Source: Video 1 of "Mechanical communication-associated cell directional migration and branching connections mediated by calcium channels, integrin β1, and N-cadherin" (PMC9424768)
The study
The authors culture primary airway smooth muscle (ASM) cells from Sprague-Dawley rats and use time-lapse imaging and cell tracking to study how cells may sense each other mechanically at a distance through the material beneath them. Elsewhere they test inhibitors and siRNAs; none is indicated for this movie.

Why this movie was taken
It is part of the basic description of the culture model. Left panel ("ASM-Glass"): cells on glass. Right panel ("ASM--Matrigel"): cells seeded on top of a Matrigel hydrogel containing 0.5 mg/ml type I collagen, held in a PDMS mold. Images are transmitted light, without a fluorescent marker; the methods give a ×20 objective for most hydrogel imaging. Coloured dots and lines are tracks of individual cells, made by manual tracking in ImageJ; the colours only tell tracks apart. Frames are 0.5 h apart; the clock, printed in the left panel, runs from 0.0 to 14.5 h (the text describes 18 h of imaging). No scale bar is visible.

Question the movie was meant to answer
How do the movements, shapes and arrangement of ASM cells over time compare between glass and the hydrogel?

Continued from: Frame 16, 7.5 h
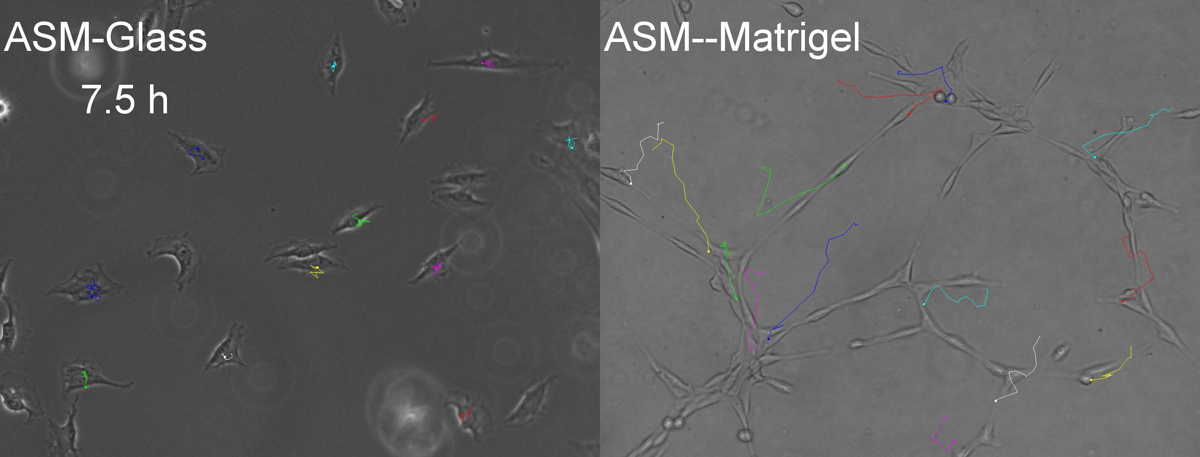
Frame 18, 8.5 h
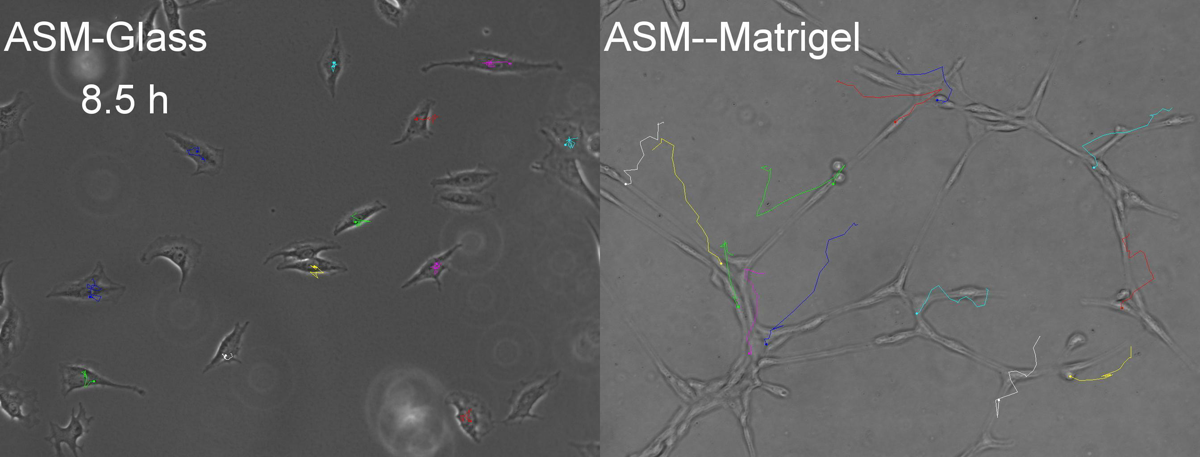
The smooth muscle cells on the gel quickly restore the strand lost at 7.5 h while a member of another strand divides. By 8.0 h the hub's right-hand strand again meets the opposing branch of the central network, closing a narrow loop, so the loss was turnover rather than collapse; re-joining along the same path could reflect matrix aligned by earlier traction, though fibres are not visible. The thin upper-central link thickens slightly and holds.

On the new left-to-upper strand, the tracked cell rounds up at 8.0 h and becomes two spheres by 8.5 h, probably mitosis. Its lower strand stays straight, but the upper contact opens as the cell rounds, leaving the opposing arm with a free tip; by 8.5 h that arm has grown back almost to the pair. The earlier lower-left pair flattens into its arm, a second pair appears on the neighbouring arm at 8.0 h, and the upper pair is re-spreading.

On glass, the crescent cell narrows its lower horn as its lamella fans out on the convex side. The rounded edge cell has spread again, so its division is unconfirmed. No chain forms.

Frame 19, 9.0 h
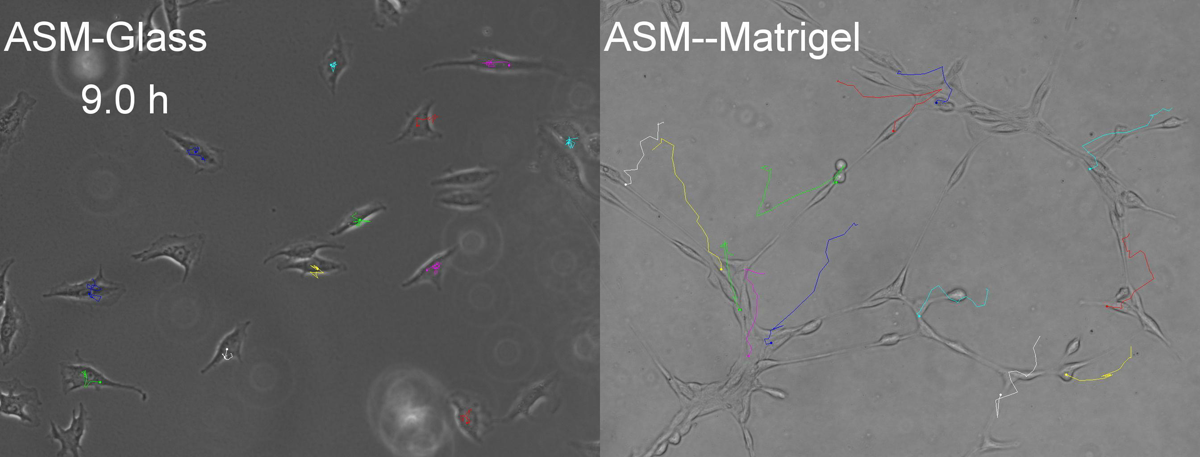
The smooth muscle cells on the gel keep the overall mesh while individual members switch between elongated and compact forms. The spindle pointing right from the central network has pulled in its long process and become a short, thick body still attached at its base. That could be contraction after losing its distal hold, or rounding before division. The reverse happens at lower right, where the isolated rounded cell stretches into a spindle aimed at the junction below. The lower-right group's strand now appears to reach the tracked cell there, and another tracked cell shifts outward along its arm toward open gel.

The probable daughters on the left-to-upper strand remain paired, with the lower strand straight, and the arm above now reaches them as a thin line, so the contact opened by rounding is closing again. The upper-central link is very thin but runs straight and unbroken, drawn out between its cell body and the central node.

On glass, the crescent cell re-extends a pointed horn and another becomes more triangular, but their bodies barely travel and no chain forms.

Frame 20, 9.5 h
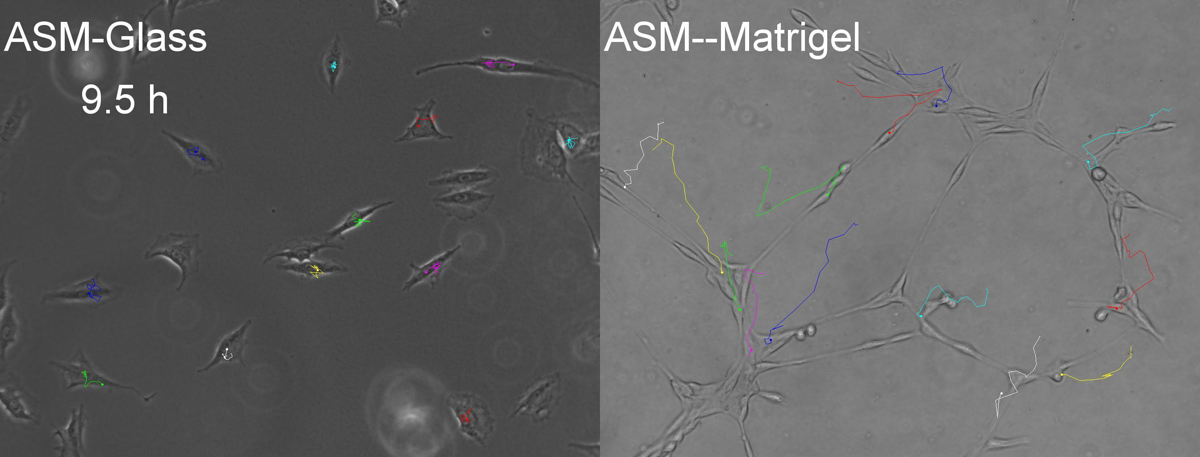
The smooth muscle cells on the gel are returning probable daughters to the network while others round up within it. The two spheres on the left-to-upper strand have lengthened along its axis, and the strand runs up to the tracked cell near the upper group. This strengthens the reading of mitosis: the daughters probably re-adhere along existing cells and matrix, repairing the weak contact. The short, thick cell beside the central network now looks like two rounded bodies, favouring division over simple recoil, and a similar pair sits beside the strand from hub to central node. A tracked cell at far right has rounded up, perhaps entering mitosis, and a second, smaller round cell is coming away from the group below it. The upper-central link stays thin, straight and continuous.

On glass, the longest tracked cell extends one process much farther, so strong elongation does not require the gel, and its body has begun to shift after it. A broad, thin-margined cell has also crawled in from the field edge. One member of a parallel pair and a lower cell show broader lamellae, though sharper focus helps reveal them. The other bodies stay put and no chain forms.

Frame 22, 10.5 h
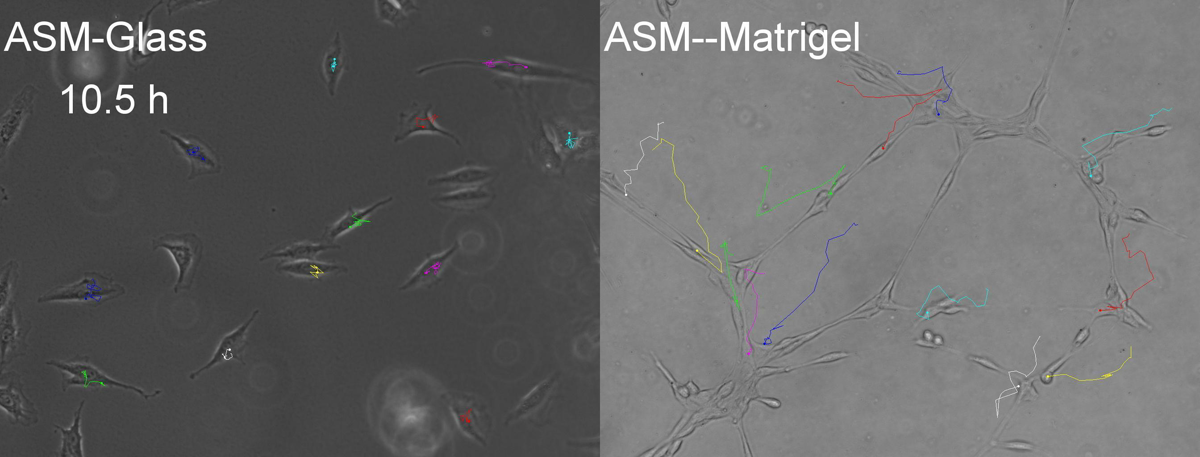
The smooth muscle cells on the gel lose an important junction, apparently because its own cell divides. At 10.0 h the cell where the central network, the hub's lower right-hand strand and the lower-right strand met has rounded up, and all three strands have come apart from it, reopening the narrow loop; by 10.5 h it is two spheres lying in the gap. Mitotic rounding probably released the junction, and tension then pulled the hub's cut strand back, since its end lies shorter by 10.5 h. The pair beside the central network seen at 9.5 h re-spreads into two spindles.

At far right, the rounded tracked cell becomes two spheres by 10.0 h and begins to flatten by 10.5 h, strongly suggesting mitosis. Below it, a rounded cell leaves its group and elongates toward the lower tracked cells, nearly or fully bridging that gap as those two converge. The upper-central link holds, and the daughters on the left-to-upper strand now look integrated.

On glass, the close-up tracked cell withdraws its side projections into a smoother spindle. The longest cell is now migrating: its body advances while a long thin tail stays anchored behind. Most other bodies stay put and no chain forms.

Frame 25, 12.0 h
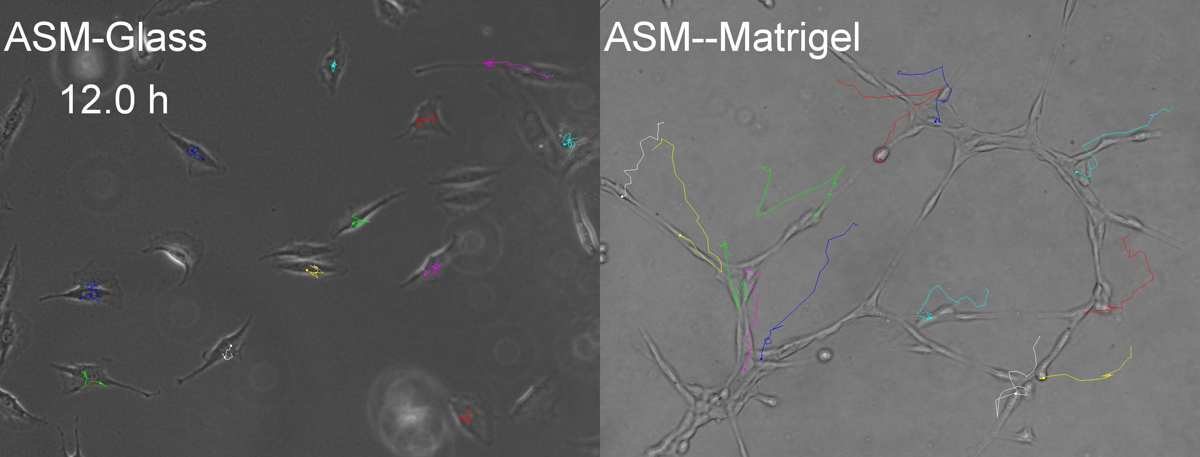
The smooth muscle cells on the gel repair the lower junction lost at 10.0 h, apparently with newly divided cells. The paired round cells in that gap lengthen by 11.0 h, supporting division; a narrow gap remains at 11.5 h, and by 12.0 h the strand from the central network to the lower-right group is continuous. The cell elongating below the far-right group now clearly joins the lower tracked cells. The central spindle and that group also send thin, collinear processes toward each other, not yet meeting. Re-bridging the old gap again suggests guidance along previously strained matrix, though chemical cues and short distance could also explain it.

The upper-central link holds throughout, and its cell body slides down it toward the central node. The tracked cell on the left-to-upper strand rounds up at 12.0 h, perhaps for mitosis, and the strand below fades before reaching it. The end cell of the hub's lower right-hand strand also rounds up and sits alone as a sphere.

On glass, the crescent cell withdraws its lower horn into a fan and the close pair draws nearer. The longest cell keeps moving away from its thin tail and an elongated cell appears at the edge, so some cells travel, but no network forms.

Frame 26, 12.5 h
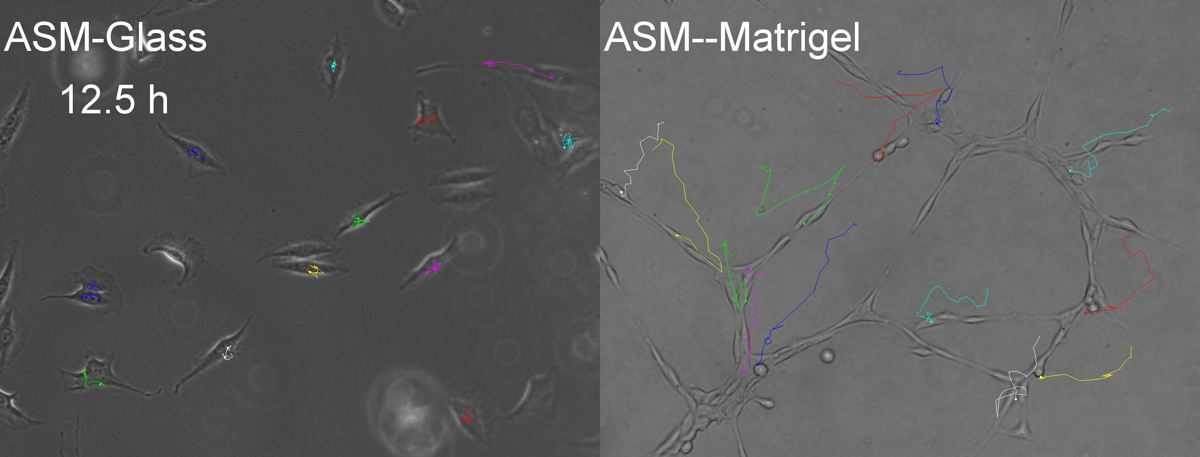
The smooth muscle cells on the gel keep dividing within a mesh that mostly holds. The tracked cell that rounded on the left-to-upper strand at 12.0 h is now two or more adjoining bodies in line with the strand, strongly supporting mitosis; the strand below still ends just short of them, so a dividing member temporarily weakens its link. Rounded bodies also stand out at the far-right junction and the hub's right edge, probably cells entering or finishing division, although local crowding or contraction could round them too. The sphere beside the hub remains alone and round.

The repaired lower junction and the upper-central link both persist, the latter with its cell body still sliding toward the central node. The collinear processes from the central spindle and the lower-right group still fade before visibly meeting, but the gap has narrowed. Such aligned, opposed growth fits guidance by strained matrix, without excluding chemical cues.

On glass, one tracked cell spreads a broader, notched lamella and an edge cell widens into a curve, probably through local actin protrusion. Apart from the long migrating cell, bodies barely travel and no network forms.

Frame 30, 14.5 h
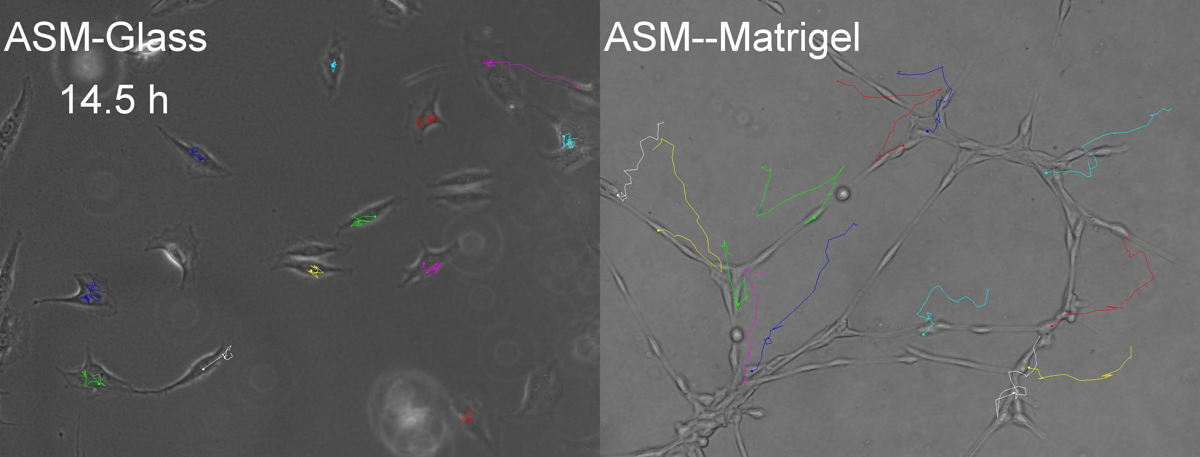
The smooth muscle cells on the gel end the movie in a more connected mesh, partly built by newly divided cells. The isolated round cell beside the hub appears as two bodies by 13.0 h; by 13.5 h these have elongated in line and form a second strand from the hub toward the lower-right group. The daughters on the left-to-upper strand re-join it by 13.0 h, supporting division there. The aligned processes from the central spindle and lower-right group meet by about 13.5 h as the tracked cell there shifts inward, while the upper-central link persists. Two cells on strands have newly rounded, perhaps for mitosis.

The gel itself has been reshaped: specks on opposite sides of the field lie roughly 15-20% closer together than at the start. That shows compaction, most simply by the cells' shared pull, and fits guidance through strained matrix, though chemical cues and proximity remain possible.

On glass, two lower tracked cells meet process to process by 13.5 h and stay apparently linked, so end-to-end contact can form there too. By 13.0 h the longest cell has torn off its anchored tail, leaving a strip behind as its body moves to the field edge. Most other bodies barely travel and no branched network develops.

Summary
Airway smooth muscle cells grip the surface, protrude and pull; on the soft gel they assembled into a network and drew the gel together, while on glass most acted alone. At 0.0 h both fields held mainly compact cells, with some small gel groups. By 2.5 h the gel cells had lengthened across gaps into branched chains, and loops closed at 3.0 and 4.0 h. From 4.0 to 6.5 h bodies gathered into hubs, partly along strands and partly carried by the contracting gel, with some moving outward. The mesh then turned over: links broke (3.0, 5.0, 7.5 and 10.0 h) and were replaced, while probable divisions occurred within strands from 2.5 h on. At 14.5 h long strands joined hubs across the field. Actomyosin tension probably straightened and sometimes broke them.

On glass, cells spread, became spindles or crescents, and repeatedly changed polarity. Most stayed near their starting points, although one long cell migrated from 8.0 h and tore off its tail by 13.0 h. One process-to-process contact formed by 13.5 h.

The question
The movie answers clearly for arrangement and partly for movement and shape. Gel cells form a connected, remodelling mesh (2.5, 6.5 and 14.5 h), whereas glass cells remain mostly separate. Gel tracks are longer, but about half of the typical tracked cell's net displacement is matched by movement of the gel around it; the remainder is still about twice the extent of a typical glass track. Gel cells become slender and aligned end to end; glass cells vary more and can elongate alone, so elongation is not unique to gel. One field each, denser gel seeding, different substrate chemistry and no scale bar limit comparison. The movie shows gel deformation but neither force nor fibres, so it cannot establish mechanical sensing at a distance. In a companion movie of this study, gel cells given ML-7 or blebbistatin, which lower myosin activity, stay mostly separate while untreated cells form a long chain, which supports a need for contraction.

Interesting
1. Lost links re-form across similar gaps: the bridge to the lower-right group opens at 5.0 and 10.0 h and is closed by 5.5 and 12.0 h, and the hub's right-hand strand opens at 7.5 h and closes by 8.0 h. The upper-central link, lost at 3.0 h, returns at 6.0 h at a different anchor and then lasts. Earlier traction may leave aligned collagen as a guide. Re-bridging is clear, the mechanism a guess. Image collagen, then cut strands with a laser, with and without softening or realigning the matrix.

2. Strand cells apparently divide, releasing a link as they round, and their daughters re-spread to restore it, as at lower right (2.0–3.0 and 10.0–12.0 h) and on the left-to-upper strand (8.0–9.5 and 12.0–13.0 h). Mitosis is very likely; that rounding, rather than tension, opens the link is moderately so. Test with a histone reporter, traction maps and division blockade.

3. Specks in the open gel converge: those on the right move left, those on the left move right, and all shift toward the lower hub side, ending roughly 15–20% closer across the field, while the glass background stays fixed. The gel is therefore compacted over distances of many cell lengths, although a uniform drift is mixed in. Convergence is clear, contraction by the cells its likeliest cause. Embed beads, subtract their motion from the tracks, and repeat with few cells or with myosin inhibited.

